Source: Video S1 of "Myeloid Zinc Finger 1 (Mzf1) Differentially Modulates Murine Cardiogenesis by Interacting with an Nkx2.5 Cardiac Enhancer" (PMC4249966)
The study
The authors ask whether the transcription factor Mzf1 acts on a cardiac enhancer of the Nkx2.5 gene, and whether it affects the formation of cardiac progenitor cells from mouse embryonic stem (ES) cells. They compare an ES line with doxycycline-inducible Mzf1 with its parent line.

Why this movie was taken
It is the reference recording of the parent Nkx2.5 cardiac enhancer-eGFP ES line, without the Mzf1 transgene. The cells were differentiated by the hanging-drop method into embryoid bodies (EBs) and filmed on day eight. Green is eGFP driven by the Nkx2.5 cardiac enhancer, which the authors use to mark cardiac progenitor cells; cells without enhancer activity are dark. Single fluorescence view, magnification 100×. The movie is assembled from a series of single pictures (50-70 images according to the caption), not real time, so the speed or rate of any change is not meaningful. No interval, clock or scale bar is given.

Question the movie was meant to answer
How are the eGFP-positive cells of the parent line arranged at day eight, and what, if anything, do they do during the recording?

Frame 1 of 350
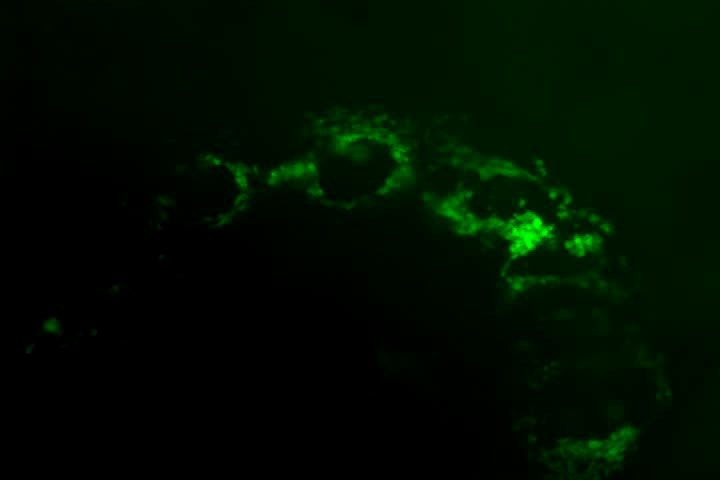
In this day-eight embryoid body, a minority of cells have the Nkx2.5 cardiac enhancer active, and they are grouped rather than scattered. ES cells aggregated in a hanging drop form mesoderm among other lineages. Some of that mesoderm becomes cardiac progenitors, in which factors such as GATA4 and Smads are known from other work to switch on this enhancer. Here the enhancer drives eGFP, so brightness reports enhancer activity, with a lag because eGFP is long-lived; a cell may stay bright after the enhancer quietens. This parent line lacks the Mzf1 transgene, so it shows what differentiation yields without forced Mzf1.

The eGFP-positive cells form a broken arc, probably following the margin of the embryoid body, with one very bright cluster and weaker, patchy neighbours. Several patches curve as thin cell layers around rounded, eGFP-dark spaces, one of them almost completely ringed. These could be fluid-filled cavities, which are common in embryoid bodies of this age, or knots of non-cardiac cells; fluorescence alone cannot tell them apart. The large dark area inside the arc likewise contains either enhancer-inactive cells or tissue out of focus.

By this age such progenitors can be maturing into contractile cardiomyocytes. A single frame cannot show beating, so the test is whether these layers shift and return together.

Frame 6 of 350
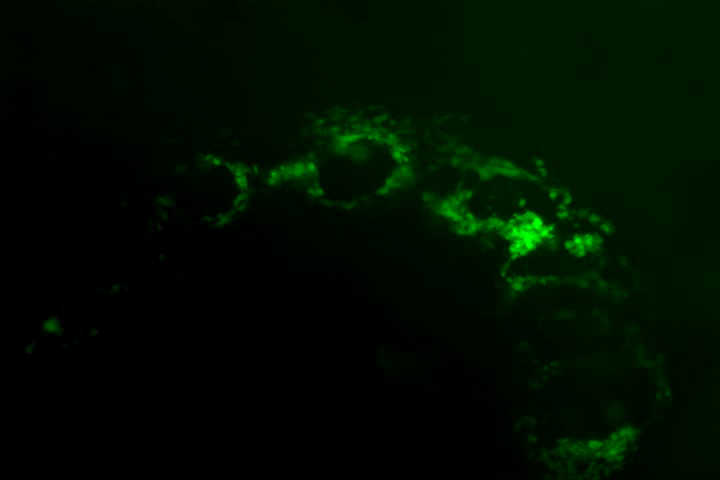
The eGFP-positive tissue around the dark space beside the brightest cluster relaxes slightly over this interval, probably the first sign of contraction and recovery. The layer next to the cluster slides back, away from the space, by about 1% of the cluster's width. The opposite layer, the small cell in the space and the neighbouring clump all move outward by less, so the region spreads by a small amount. The shift is too slight to notice by eye, but it is coordinated, and the nearly complete ring farther along the arc stays in place, so the whole embryoid body has not simply drifted.

Separate pictures are held for five frames each, so only two are compared here, and one outward step cannot establish beating. Passive recoil or a pull from eGFP-dark neighbours could also produce it. Reporter brightness is steady, as expected, because eGFP is stable and enhancer activity would normally change its level over hours.

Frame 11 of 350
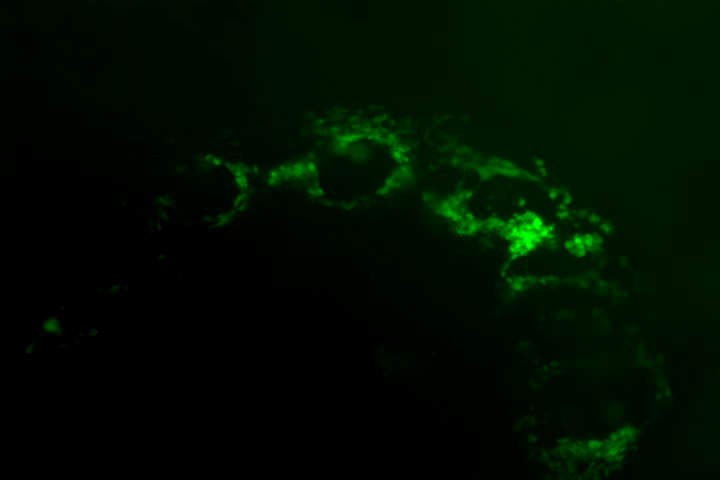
The layer beside the brightest cluster continues to ease away from the dark space, by a smaller step than before, and the opposite layer and the small cell in the space move outward with it. A slowing return like this fits relaxation after a contraction, as cross-bridges release and stretched attachments pull the tissue back to its resting shape. The ring farther along the arc keeps its width and position, and the strand below the cluster keeps its length.

This is only the third picture of the series, so the reading is still provisional. If it is right, some of these cells, or eGFP-dark cells attached to them, already have working sarcomeres; enhancer activity by itself marks cardiac identity, not contractile ability. Reporter level is unchanged. The test is whether the layer shortens again and recovers again.

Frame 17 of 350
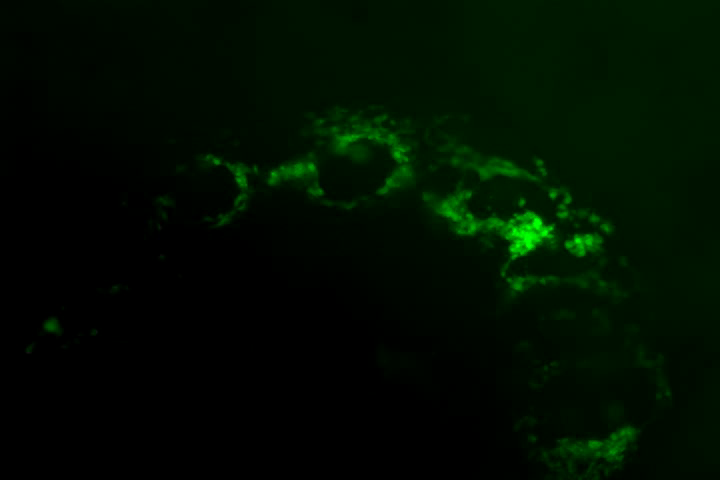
The tissue around the dark space reaches its resting shape: the layer beside the brightest cluster makes a last small step outward and stops. Across these first four pictures it has moved back by about 1.5% of the cluster's width, with the opposite layer, the small cell in the space and the separate clump spreading from one another by smaller amounts. Part of this last step could come from the video encoder refreshing the image.

The pattern, a shortened state followed by a graded return, is what relaxing muscle would do, but a single return is also compatible with slow recoil after any disturbance. The strand running from the brightest cluster to the layer beneath it keeps its length, and the nearly complete ring does not take part, so the movement is local. There is no sign of the cells migrating or of possible cavities swelling, and the reporter level is unchanged.

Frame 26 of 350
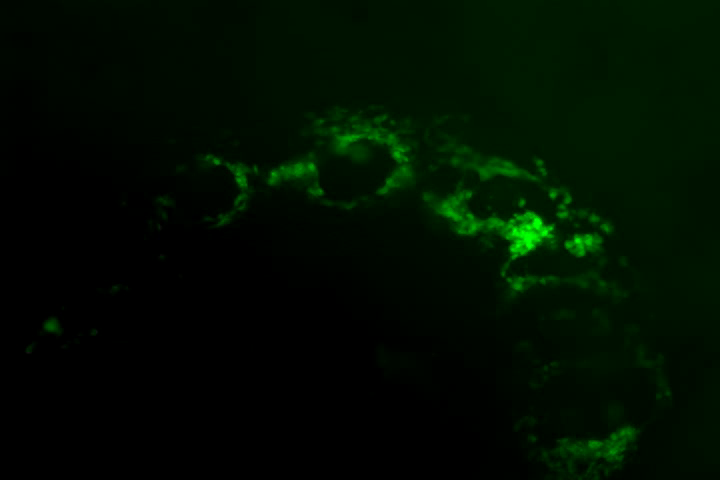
The layer beside the brightest cluster contracts, or is pulled, toward the dark space at the end of this interval. After resting for two pictures it jumps inward by about 1% of the cluster's width. The small cell in the space and the separate clump are drawn toward the cluster at the same moment, and the opposite layer moves slightly inward, so the space narrows. This reverses the earlier outward drift, and a second inward movement is hard to explain by recoil alone.

Cardiomyocyte contraction is the simplest reading. In similar hanging-drop cultures, cells with this enhancer active beat spontaneously from about day six (PMC7038042). The ring farther along the arc stays still, which argues against the stage or the whole embryoid body moving. The movement could start in the layer itself, in the cluster, or in eGFP-dark cells attached to both; fluorescence alone does not say which cells shorten. Reporter brightness does not change with the movement.

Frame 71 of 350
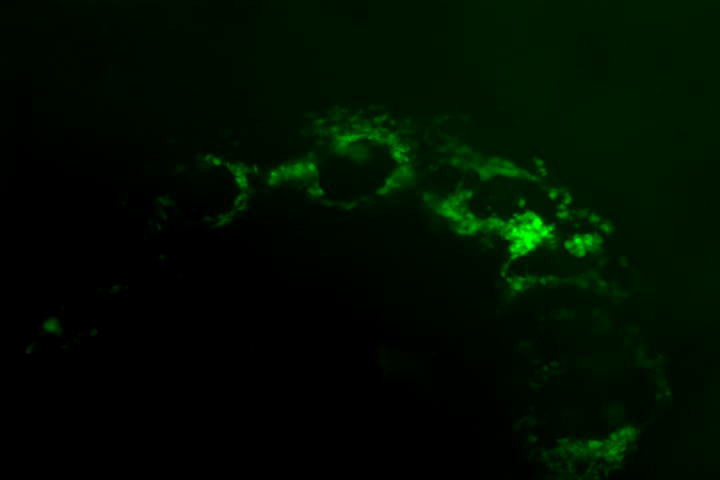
The tissue around the dark space goes through repeated shortening and recovery, so these cells are most likely beating. The layer beside the brightest cluster relaxes after frame 26, is drawn inward again near frames 46-50, returns over the next two or three pictures, and is inward once more at frame 71. The contractions are four and five pictures apart. Each time the opposite layer, the small cell in the space and the neighbouring clump converge with it and then spread back to the same resting places.

Full return after each shift means that adhesions and tissue elasticity restore the shape, with no lasting migration or detachment. The movement is small, roughly 1-1.5% of the cluster's width, and is easily missed by eye; it fits weak contraction in young cardiomyocytes. The strand below the cluster keeps its length because the cluster and the layer beneath it hardly separate. The ring farther along the arc does not move. Relative reporter level is unchanged, since eGFP follows enhancer history and not single beats.

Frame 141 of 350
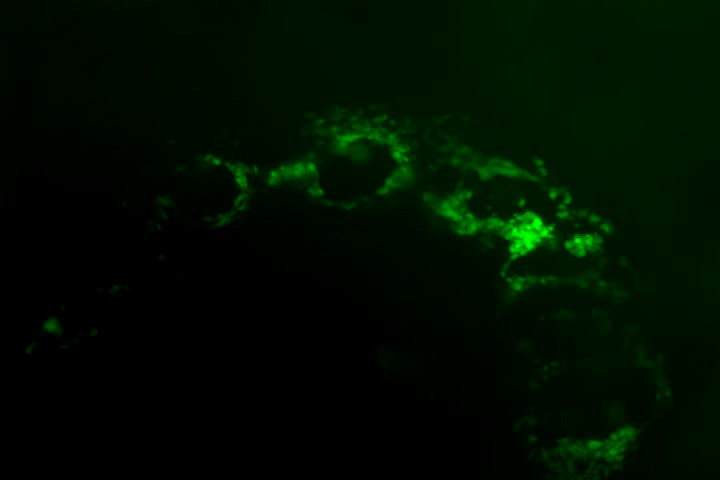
The tissue around the dark space keeps beating locally. The layer beside the brightest cluster relaxes after frame 71, contracts near frames 101-105 and more strongly near frames 121-125, and is part-way inward again at frame 141. These movements are six, four and four pictures apart. The largest moves the layer by a little over 2% of the cluster's width, and the opposite layer, the small cell in the space and the clump converge with it. The weaker shift at frame 141 was probably photographed early or late in a beat, though a weaker beat would look the same.

The nearly complete ring, the patch at one end of the arc and the sparse cells at the other stay in place during each contraction. Beating in embryoid bodies often starts in separate foci, and this looks like one focus: enhancer activity extends along the arc, but effective contraction is seen in only part of it. The other cells may be less mature, electrically uncoupled, or not cardiomyocytes. Relative eGFP level stays the same.

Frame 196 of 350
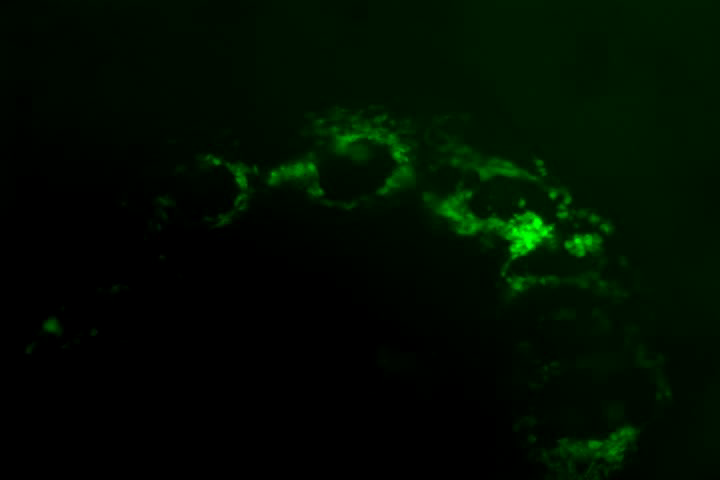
The focus beside the brightest cluster continues to contract and recover. The layer relaxes over the two pictures after frame 141, shortens strongly near frames 171-175, recovers, and is inward again at frame 196. The contractions are now six and five pictures apart. At each, the small cell in the space, the opposite layer and the neighbouring clump are drawn together and then released, and the movement is nearly 2% of the cluster's width.

The return to the same resting positions shows an elastic, attached tissue rather than cells crawling or tearing free. The recurring shortening makes quiescent cells or non-contractile progenitors unlikely for this focus, although eGFP-dark cardiomyocytes could be pulling on the eGFP-positive ones. The nearly complete ring and the end patch still do not take part. The weakest cells look softer at frame 196 in every region at once, which comes from video encoding and not from loss of reporter.

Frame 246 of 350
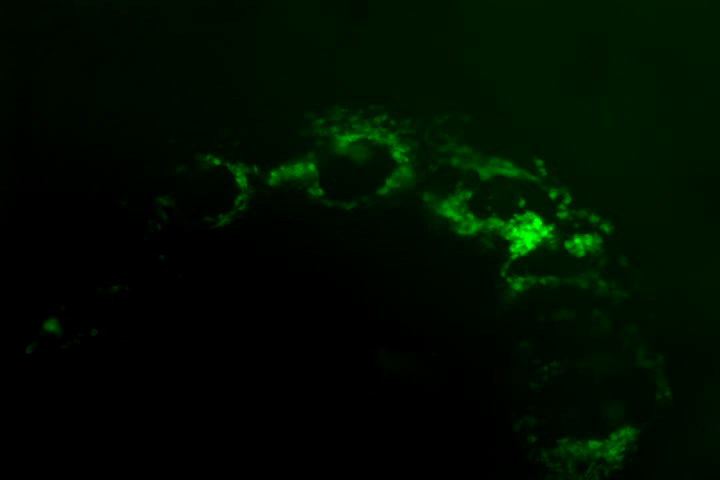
The focus keeps beating at a similar spacing. The layer beside the brightest cluster recovers after frame 196, is drawn inward near frames 221-225 and again at frame 246, each five pictures after the last. These two movements are somewhat smaller than the strongest ones, a little over 1% to about 1.5% of the cluster's width. Each picture may catch a beat at a different phase, so this need not mean that the cells are contracting more weakly.

The dark space narrows while the layer is inward and regains its width afterward, so the beats leave no lasting remodelling. The ring farther along the arc and the patch at its end remain still. The faint cells that looked softer last time are crisp again in unchanged positions, which supports an encoding cause rather than reporter loss. Sarcomere staining or calcium imaging would be needed to show which cells in the focus generate the force.

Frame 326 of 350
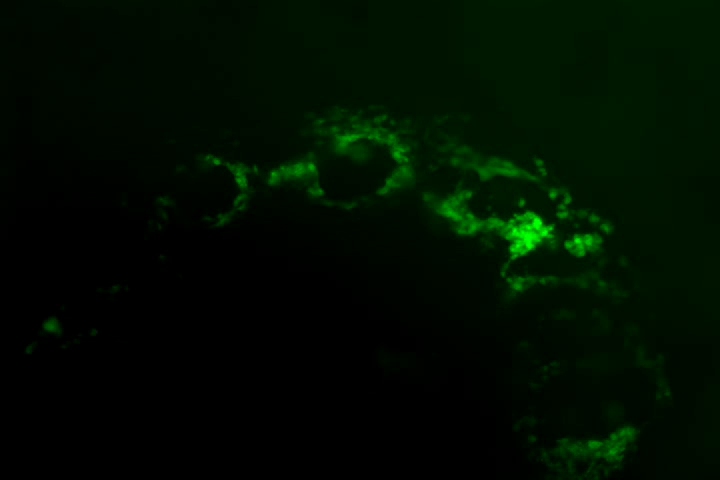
The focus beside the brightest cluster beats through this interval. The layer recovers after frame 246, contracts strongly near frames 271-275 and 291-295, shifts by less near frames 311-315, and is inward again at frame 326. The shifts are five, four, four and three pictures apart. During the strong ones the layer moves by about 2% of the cluster's width, the opposite layer and the small cell in the space come to meet it, and the clump is pulled nearer the cluster.

The slightly uneven spacing could be an irregular young pacemaker, but a regular beat photographed only every few tenths of its cycle would also look uneven. The ring and the end of the arc remain still, so day-eight parent cells with the same enhancer history differ in whether they visibly contract in this plane. Immature sarcomeres, poor electrical coupling or a different fate could each keep the still regions quiet. Relative reporter level is unchanged. On its own, this recording cannot show whether forced Mzf1 would alter any of this.

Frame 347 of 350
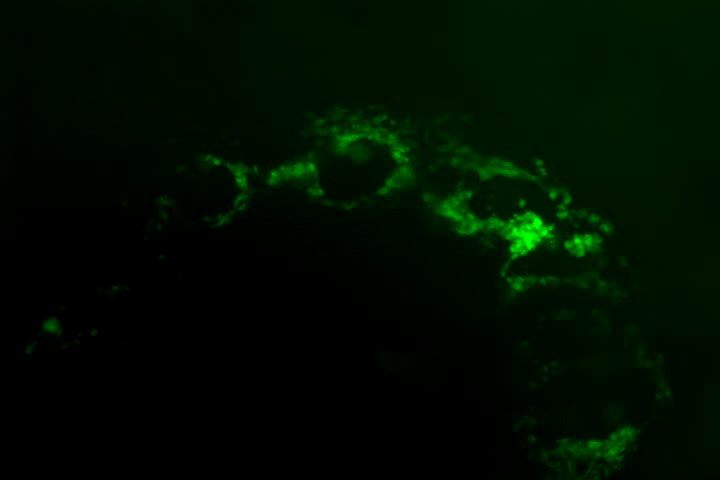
The focus beside the brightest cluster relaxes after frame 326 and contracts once more as the recording ends, four pictures later. At frame 347 the layer is inward by about 2% of the cluster's width, so the movement is as strong as before and shows no sign of running down. The strand between the cluster and the layer beneath it keeps its length, and the nearly complete ring does not move.

The parent line has therefore formed grouped cells with cardiac enhancer activity, current or recent, and part of this population most likely beats without inducible Mzf1. Between beats the cells return to the same places, with no migration and no change in relative reporter level. Steady eGFP cannot show whether the enhancer is still firing, because the protein outlasts its transcription, and the playback gives no true beat rate. Any effect of Mzf1 would need induced and uninduced embryoid bodies of the same age, compared for eGFP-positive cell number and beating.

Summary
The Nkx2.5 cardiac enhancer is active, or was recently, in a minority of this day-eight embryoid body's cells. They form a broken arc, partly as layers around dark spaces, and their resting arrangement and relative reporter level stay the same from frame 1 to 350. One part of the arc most likely beats. Around the dark space beside the brightest cluster, the eGFP-positive layer shifts inward and recovers; it is inward 14 times clearly (frames 1, 26, 46, 71, 101, 121, 171, 196, 221, 246, 271, 291, 326 and 346 onward) and twice more weakly (frames 141 and 311). Each inward position lasts five frames, one picture, so 70 pictures were shown. The shifts are only about 1-2% of the cluster's width. Brief shortening with full recovery fits weak cardiomyocyte contraction, which in other work depends on calcium-triggered sarcomere shortening. Stable eGFP cannot follow individual beats, and playback gives no beat rate.

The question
The eGFP-positive cells form a grouped, broken arc with a bright cluster, thinner layers and one nearly complete ring. They do not migrate or change relative reporter level. What they do is contract locally: the layer, the opposite layer, the small cell between them and the neighbouring clump converge and then spread back together, while the ring and both ends of the arc stay still. Movement in converging directions, with still tissue nearby, rules out stage vibration as the main cause, and the shifts do not follow the video encoder's refresh cycle. The movement is hard to see in still frames. Spontaneous beating of cells with this enhancer active is known from similar hanging-drop cultures (PMC7038042). Companion recordings of the inducible Mzf1 line, with and without doxycycline, also show small reversible shifts of eGFP-positive tissue, but single embryoid bodies cannot compare the lines.

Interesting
1. Beating is local. One focus contracts, while the ring and arc ends, with the same reporter, do not move in this plane. Contractile maturity, electrical coupling or fate may differ between enhancer-active cells, or dark neighbours may do the pulling. Confidence is high that the movement is local, low about the cause. Test with calcium imaging, and troponin and connexin-43 staining.

2. The shifts recur every three to six pictures, 4.6 on average, with varying size. This could be an irregular immature pacemaker, or a regular beat, possibly a faster one, caught at different phases by slow sampling. Confidence is high that they recur, low that the rhythm is irregular. Test with fast, timed imaging, then block myosin with blebbistatin; true contractions should stop.

3. Enhancer-active layers border rounded dark spaces. If these are cavities, their lining or neighbouring endoderm may favour cardiac fate; extraembryonic endoderm cells can release heart-inducing factors (PMC2958120). Alternatively, non-cardiac knots simply displace the cells. Confidence is high in the arrangement, low in the cause. Test with optical sections, a fluid dye, and endoderm and endothelial markers.

